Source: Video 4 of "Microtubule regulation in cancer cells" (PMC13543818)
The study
The author images the growing (plus) ends of microtubules in live cultured human cells and patient-derived samples, tracks them by computer, and compares microtubule behaviour between cell lines, gene perturbations and drug treatments, in interphase and in dividing cells.

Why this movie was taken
It belongs to a set on dividing HBL-100 cells, a breast epithelial line that expresses the simian virus 40 large T antigen. No drug treatment is mentioned. The file has no caption; the text cites it while discussing HBL-100 but also mentions MDA-MB-231 triple-negative breast cancer cells in the same sentence, so the line is likely but not certain. Single greyscale panel. The signal is the end-binding protein EB1, probably as EB1ΔC-2xEGFP, which binds transiently to growing microtubule ends and appears as short comet-like spots; unbound protein gives a diffuse glow. 120 frames; frame interval and scale are not stated for this movie, and no clock or scale bar is visible.

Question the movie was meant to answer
How are the mitotic spindle and its growing microtubule ends arranged in dividing cells of this line, and how do they behave over time?

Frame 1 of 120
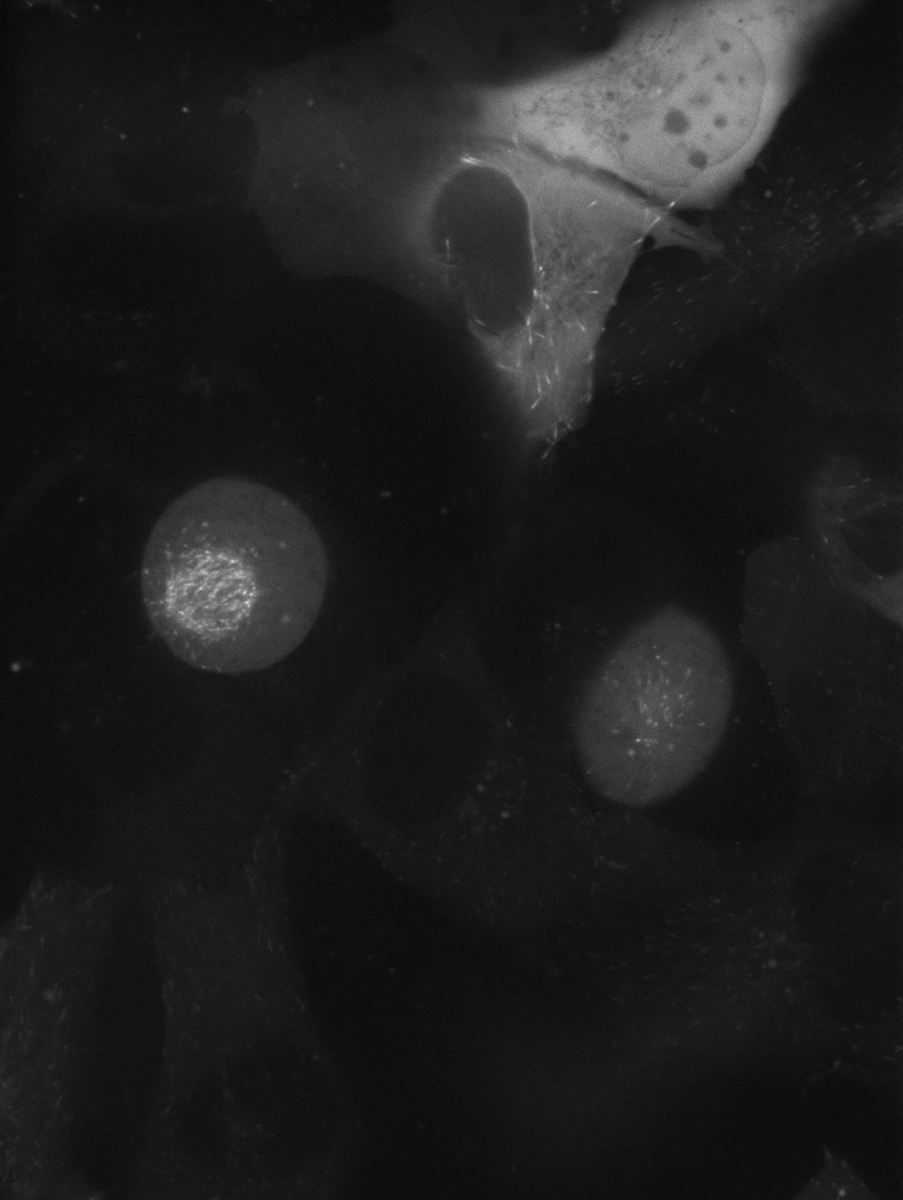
Microtubules in these cells grow by adding tubulin at their plus ends, and EB1 binds only the freshly added, probably GTP-like stretch, so each comet marks an end that is growing now; shrinking and paused ends stay dark. In interphase the array spreads through the cytoplasm, as in the flattened cells here, where comets run beside a nucleus and out to the cell edge. At mitotic entry, cells generally round up and rebuild this array as a spindle, with many short-lived microtubules nucleated at centrosomes, near chromosomes and along existing microtubules.

Two rounded cells appear to be in mitosis. One has packed its growing ends into a compact spindle about half the cell's width, lying close to one side of the cortex, with only a few comets outside it, probably on astral microtubules. No clear chromosome plate or pair of poles shows, so the stage is uncertain and the spindle may be tilted. The second, oval cell has sparser comets fanning from its middle, either because its spindle is less dense or because the focal plane grazes it.

Expression varies widely: the brightest interphase cell holds so much EB1 that comets are swamped by unbound protein. The movie can now test whether growth stays polarised and whether the spindle moves.

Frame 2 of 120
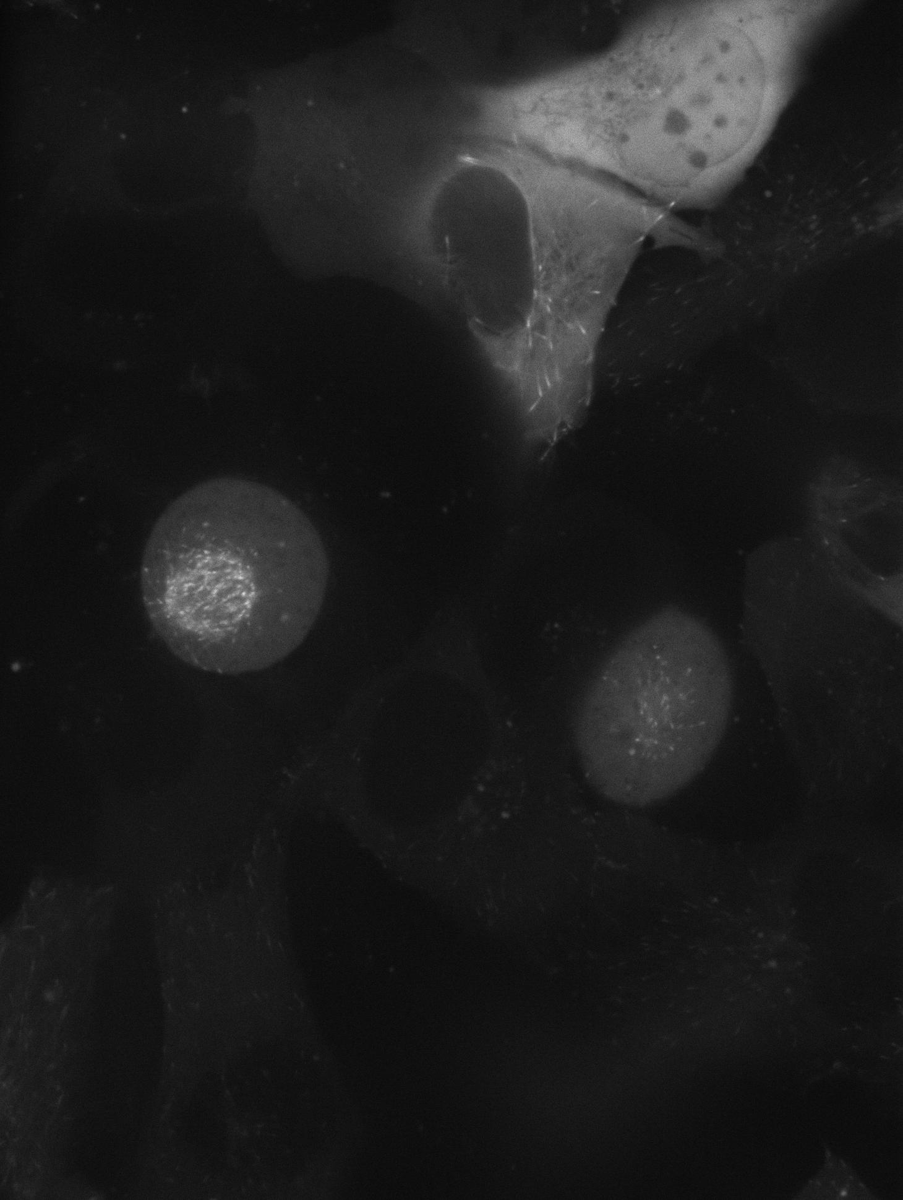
In the interphase cell with the pointed extension, microtubule plus ends keep growing, and the array is polarised. Several comets between the nucleus and the tip can be matched across the two frames, and most have advanced toward the tip by only a fraction of their own length. The comet advances because EB1 probably binds new tubulin at the front and leaves older lattice behind as its GTP is hydrolysed, so the spot travels although the microtubule itself need not slide. In other cells, plus ends typically grow at a few tenths of a micrometre per second, so this small step suggests frames perhaps a second or so apart, close enough to follow individual ends.

Neither mitotic cell changes visibly in shape, and the compact spindle stays off-centre near the same side of the cortex. Its crowded comets shimmer, consistent with growth within a spindle of steady size, but they cannot be matched one by one here. One step is too short to judge spindle movement or stage.

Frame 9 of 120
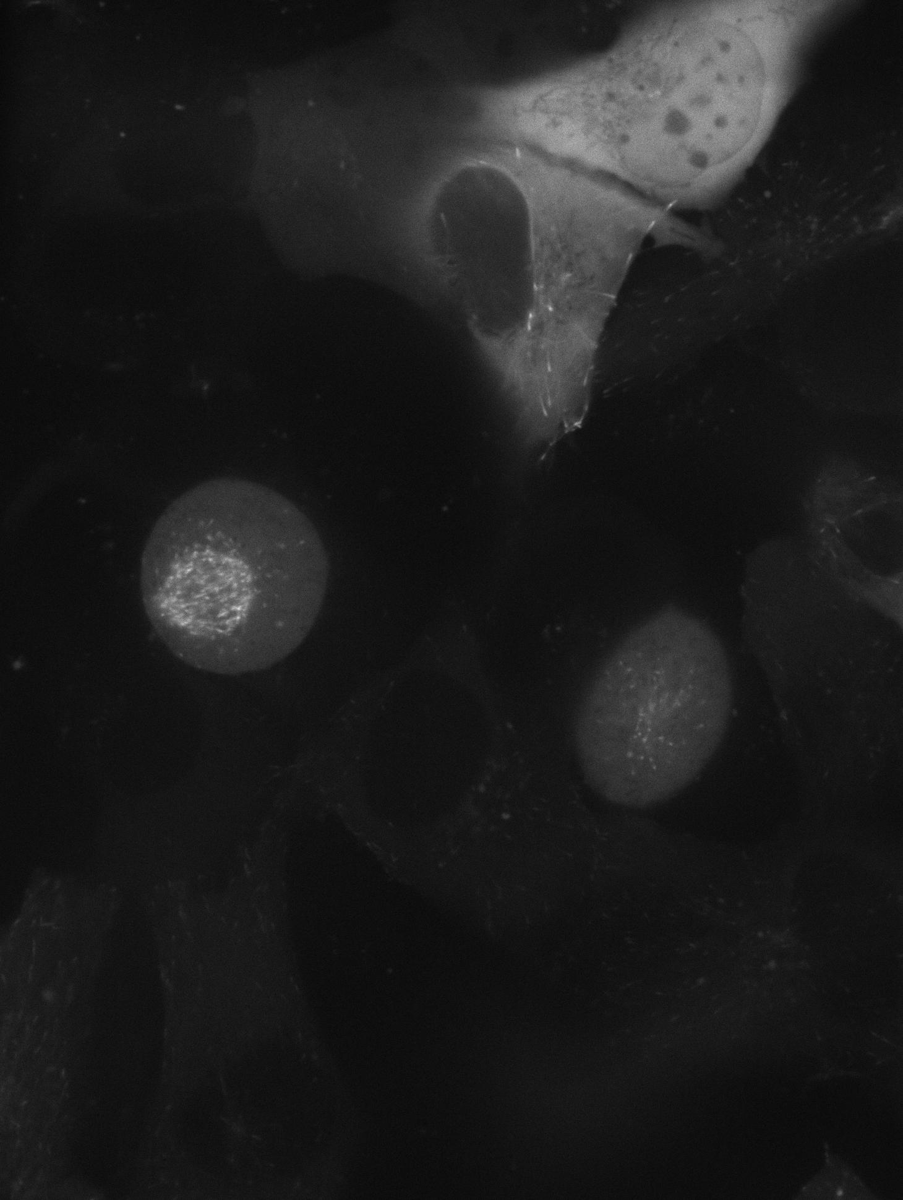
Microtubule plus ends in the pointed interphase cell keep growing steadily through this stretch. Most of the comets that lay between nucleus and tip in the last note are still there, each shifted tipward by about its own length, so the same ends have probably added tubulin without pausing. A few have gone, including one on the inner side that dims and fades; a microtubule that pauses or shrinks loses its comet, but leaving the focal plane looks the same. Along the outer margin one end follows the cell edge down to the corner of the tip, where bright comets gather, while the tip itself barely moves. Growth is therefore guided along the cortex and explores the edge without pushing it outward.

The compact spindle keeps its size and off-centre position while its comet pattern is rewritten and scattered comets appear beyond its rim, on the side facing the larger cytoplasm. This fits a steady state in which growth is balanced by shrinkage, with some probably astral ends exploring the cytoplasm. The oval cell's comets also rearrange, still spreading from its middle. Neither cell shows a visible change of stage.

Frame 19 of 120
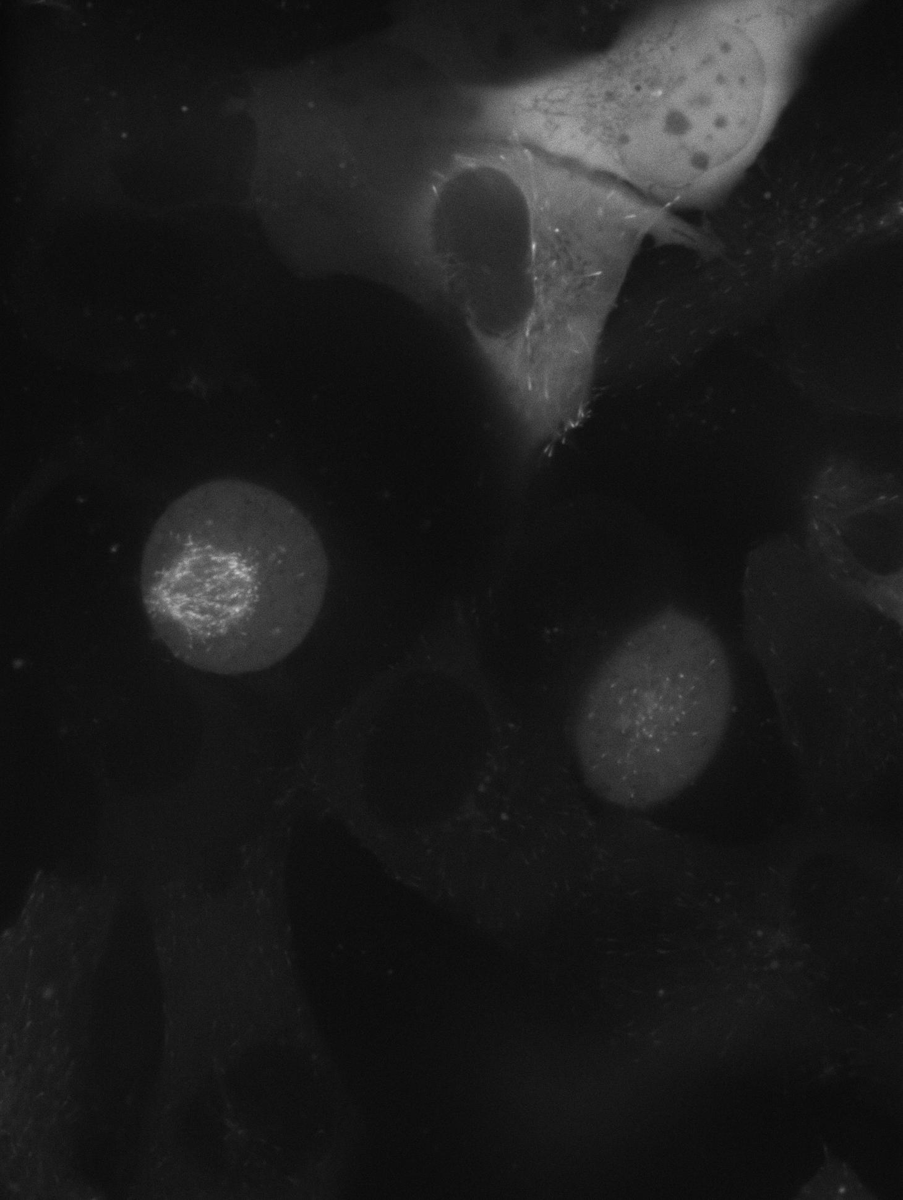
The compact spindle's growing ends begin to show a shared layout while they keep turning over. Its comets, earlier a rounded mesh, now run mostly crosswise, and several lines draw together near the nearest cortex, where a spindle pole probably lies. Many comets on that side move away from the cortex, while some on the opposite side move back toward it. Because comets travel away from the microtubules' minus ends, that hints at a second source of microtubules on the far side, but too few comets can be followed here to be sure. The cell outline and the spindle's size hold, and no separating halves appear, so this is not anaphase elongation.

In the oval cell the fan of streaks gives way to scattered dots, as expected if ends now grow toward or away from the viewer, though a slight focus drift could do the same.

At the tip of the pointed interphase cell, short comets now cluster and point outward rather than curving along the edge, while those along its outer margin are lost. Growing ends still reach the tip, but it does not visibly advance.

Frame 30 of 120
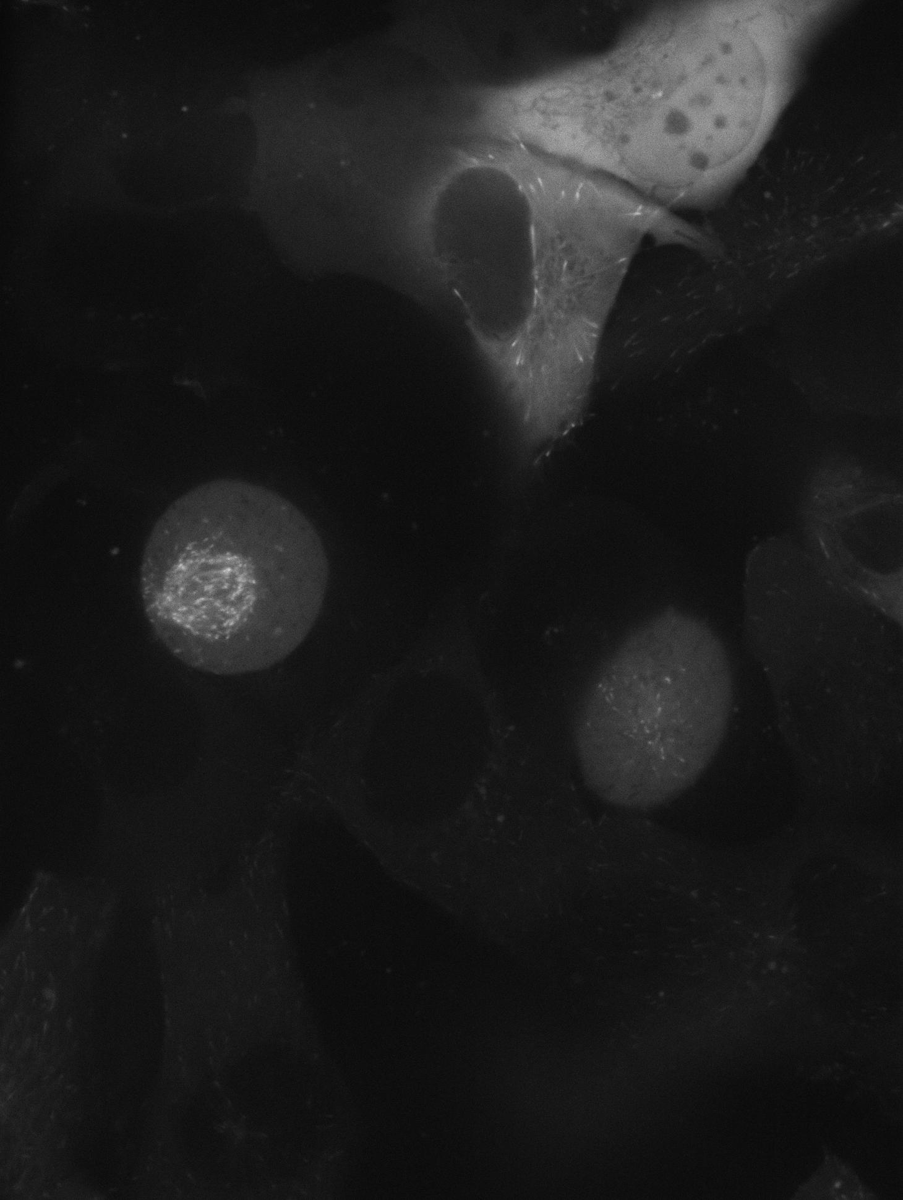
The compact spindle loses the crosswise look it showed earlier, but its growth now reveals an underlying order. Comets form a rounded mesh with mixed orientations and the lines at the nearest cortex weaken, yet most ends in the half next to that cortex advance away from it, and most in the opposite half advance back toward the middle. Microtubules therefore seem to arise at two opposite ends of the mass and to grow into each other, as in a bipolar spindle with its axis close to the image plane. Position and size stay about the same, so the change of texture probably comes from turnover or slight rocking. The oval cell's streaks again radiate from a central region, as expected of growth away from one spindle pole. Neither cell shows anaphase separation.

In the pointed interphase cell, comets now surround a region beside the nucleus and mostly point outward, suggesting a centrosome or Golgi-based organising centre there. Other ends keep following the nuclear margin, which probably guides their growth. The cluster at the tip thins and dims without the tip advancing, so the burst of growing ends there was temporary.

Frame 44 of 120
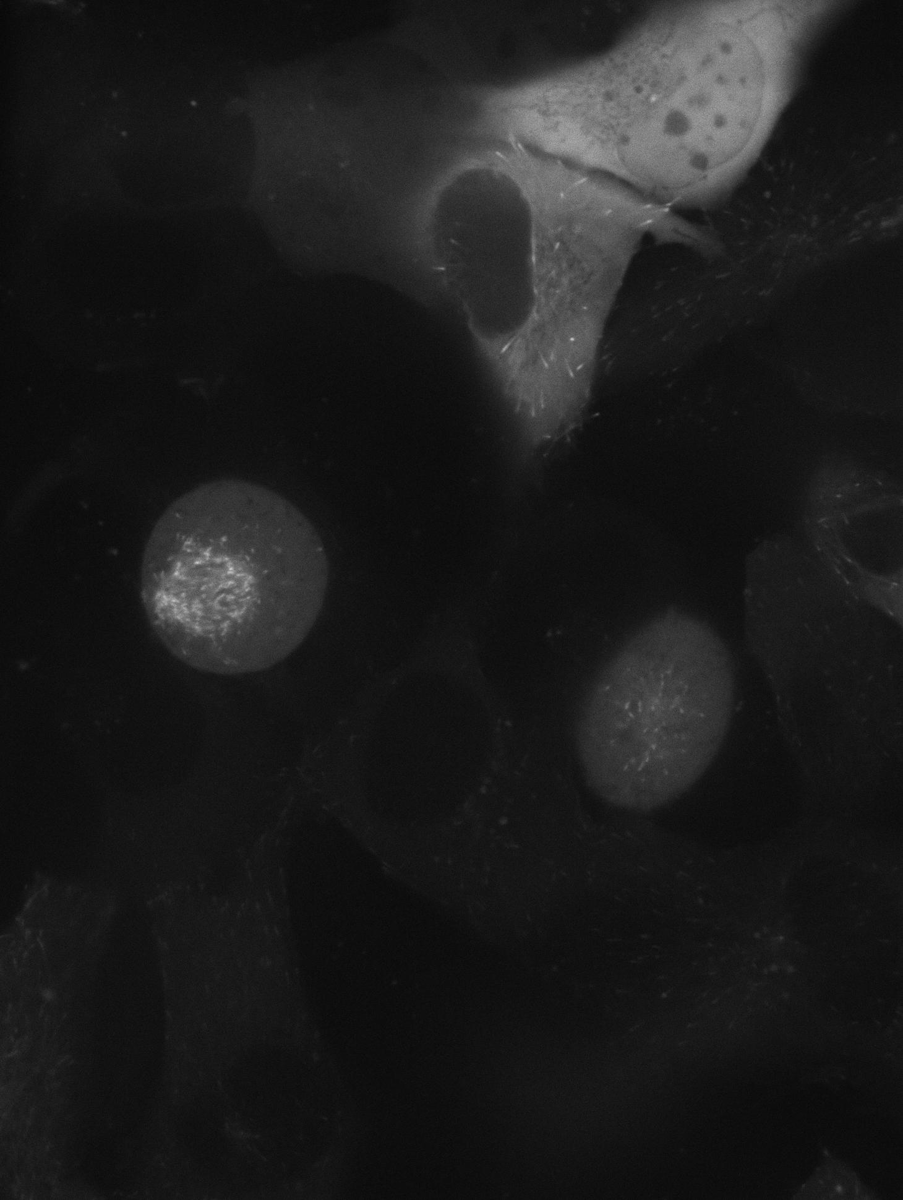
In the pointed interphase cell, a new cohort of microtubules grows toward the tip. Several roughly parallel comets start just beyond the nucleus and advance together over successive frames, reaching the base of the tip by now. Their similar direction and pace suggest a shared guide, perhaps older microtubules or the narrowing cell shape. Other comets now cross the nuclear area, probably growing over or under the nucleus, while some still follow its margin. Fewer comets remain along the tip edge, and the tip does not advance.

The compact spindle became crosswise again partway through and now has a more ragged rim, with short comets projecting into the larger cytoplasm. Its two halves keep growing in opposite senses: ends beside the nearest cortex move inward, ends on the far side move back toward it. This supports two poles, one near the cortex and one at the opposite rim, with turnover or slight rocking changing how clearly they show. The oval cell's comets again alternate between dots and radiating streaks. Neither cell shows separating halves, so neither has visibly entered anaphase.

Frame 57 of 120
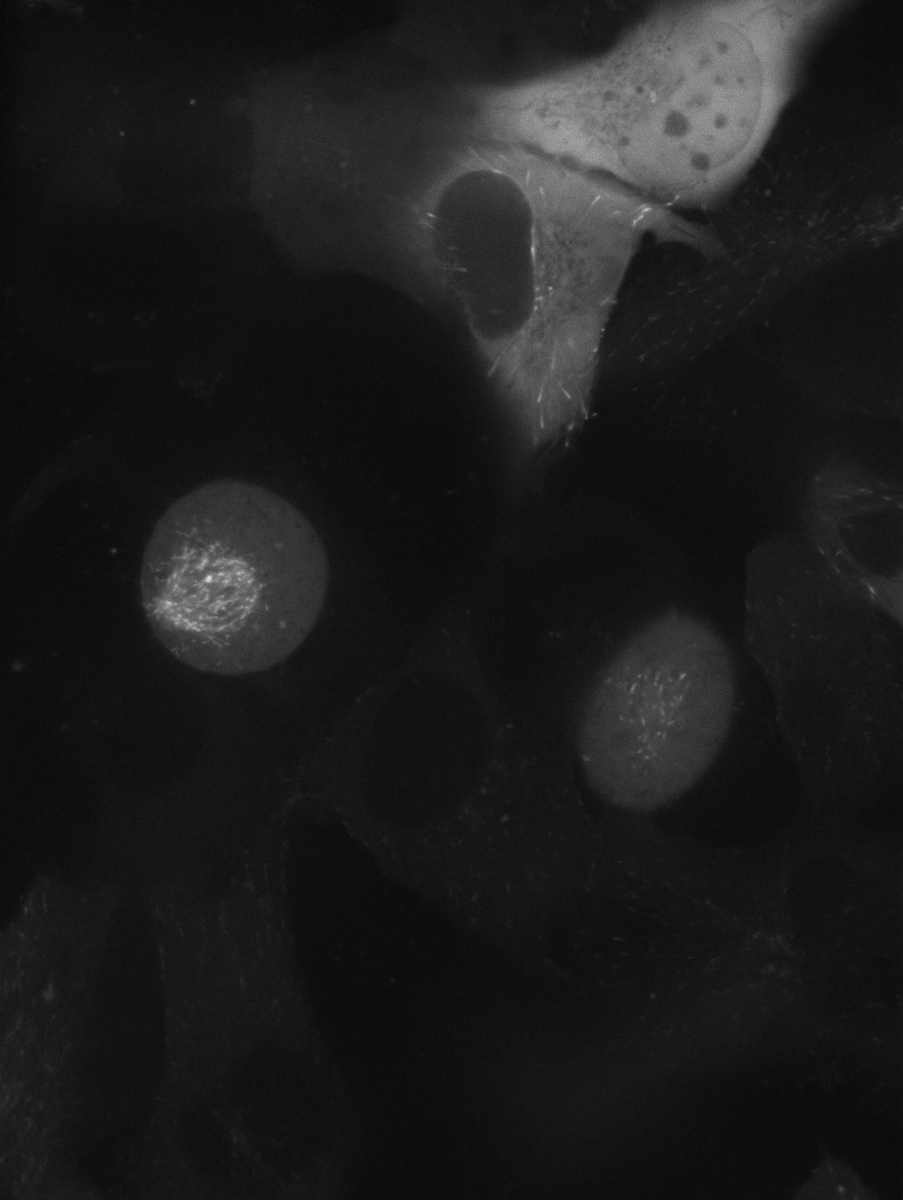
The compact spindle has kept its size and off-centre position while its comets regained an ordered layout. For several successive frames they ran in long, gently curved tracks drawing together at the nearest cortex, where a pole probably sits; other ends leave the same site and grow outside the spindle, probably as astral microtubules. The tracks now bow around the spindle's interior, and ends still travel inward from the cortical side and back from the far side, as between two poles. A bright spot stands within the spindle, but it lies well inside the rim, away from the places where growth starts, so overlapping comets explain it better than a pole. The recurring convergence at the same cortical site suggests that this pole stays there. The oval cell's comets are now denser in one half, but neither cell shows separating halves.

In the pointed interphase cell, a new set of long comets reaches the tip, which barely moves. Ends on the opposite side have grown off the nuclear area into the cytoplasm beyond, supporting outward growth from an organising centre beside the nucleus. A bright streak persists at the nuclear margin, probably from successive ends following it.

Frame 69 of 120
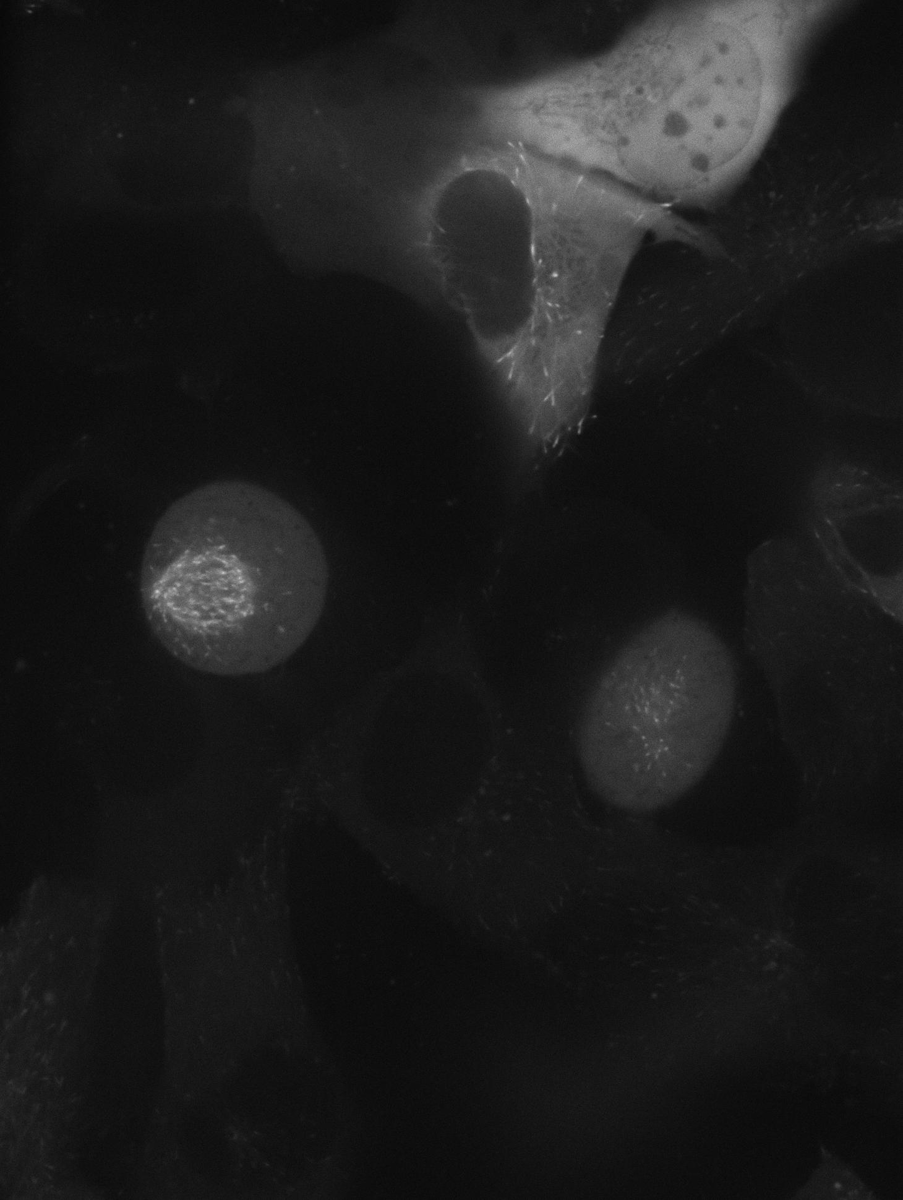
The compact spindle has drawn its growing ends back into crosswise order. Its comets now form tracks that taper toward the same site at the nearest cortex, which supports a persistent pole there. The opposite end stays blunt, so the second pole suspected at that rim is probably loosely focused or a little out of focus. Growth in the two halves is less clearly opposed during this stretch, as ends also sweep around the rim, perhaps because the spindle rocks. The bright interior spot was lost within a few frames, as overlapping comets would be. Fewer comets project beyond the rim, but size and position hold, as expected when growth and shrinkage balance.

In the oval cell, comets now fall into two groups, one toward the pointed end and one away from it. Many ends grow away from the region between them, so a single pole seen nearly end-on explains the groups better than two separating halves.

In the pointed interphase cell, the earlier cohort reaches the tip as a row of outward-pointing comets. These are much brighter than those in the dim neighbour, so most probably belong to this cell. Another cohort appears just below the nucleus and advances behind it, yet the tip stays put, so repeated microtubule arrival alone does not push it outward.

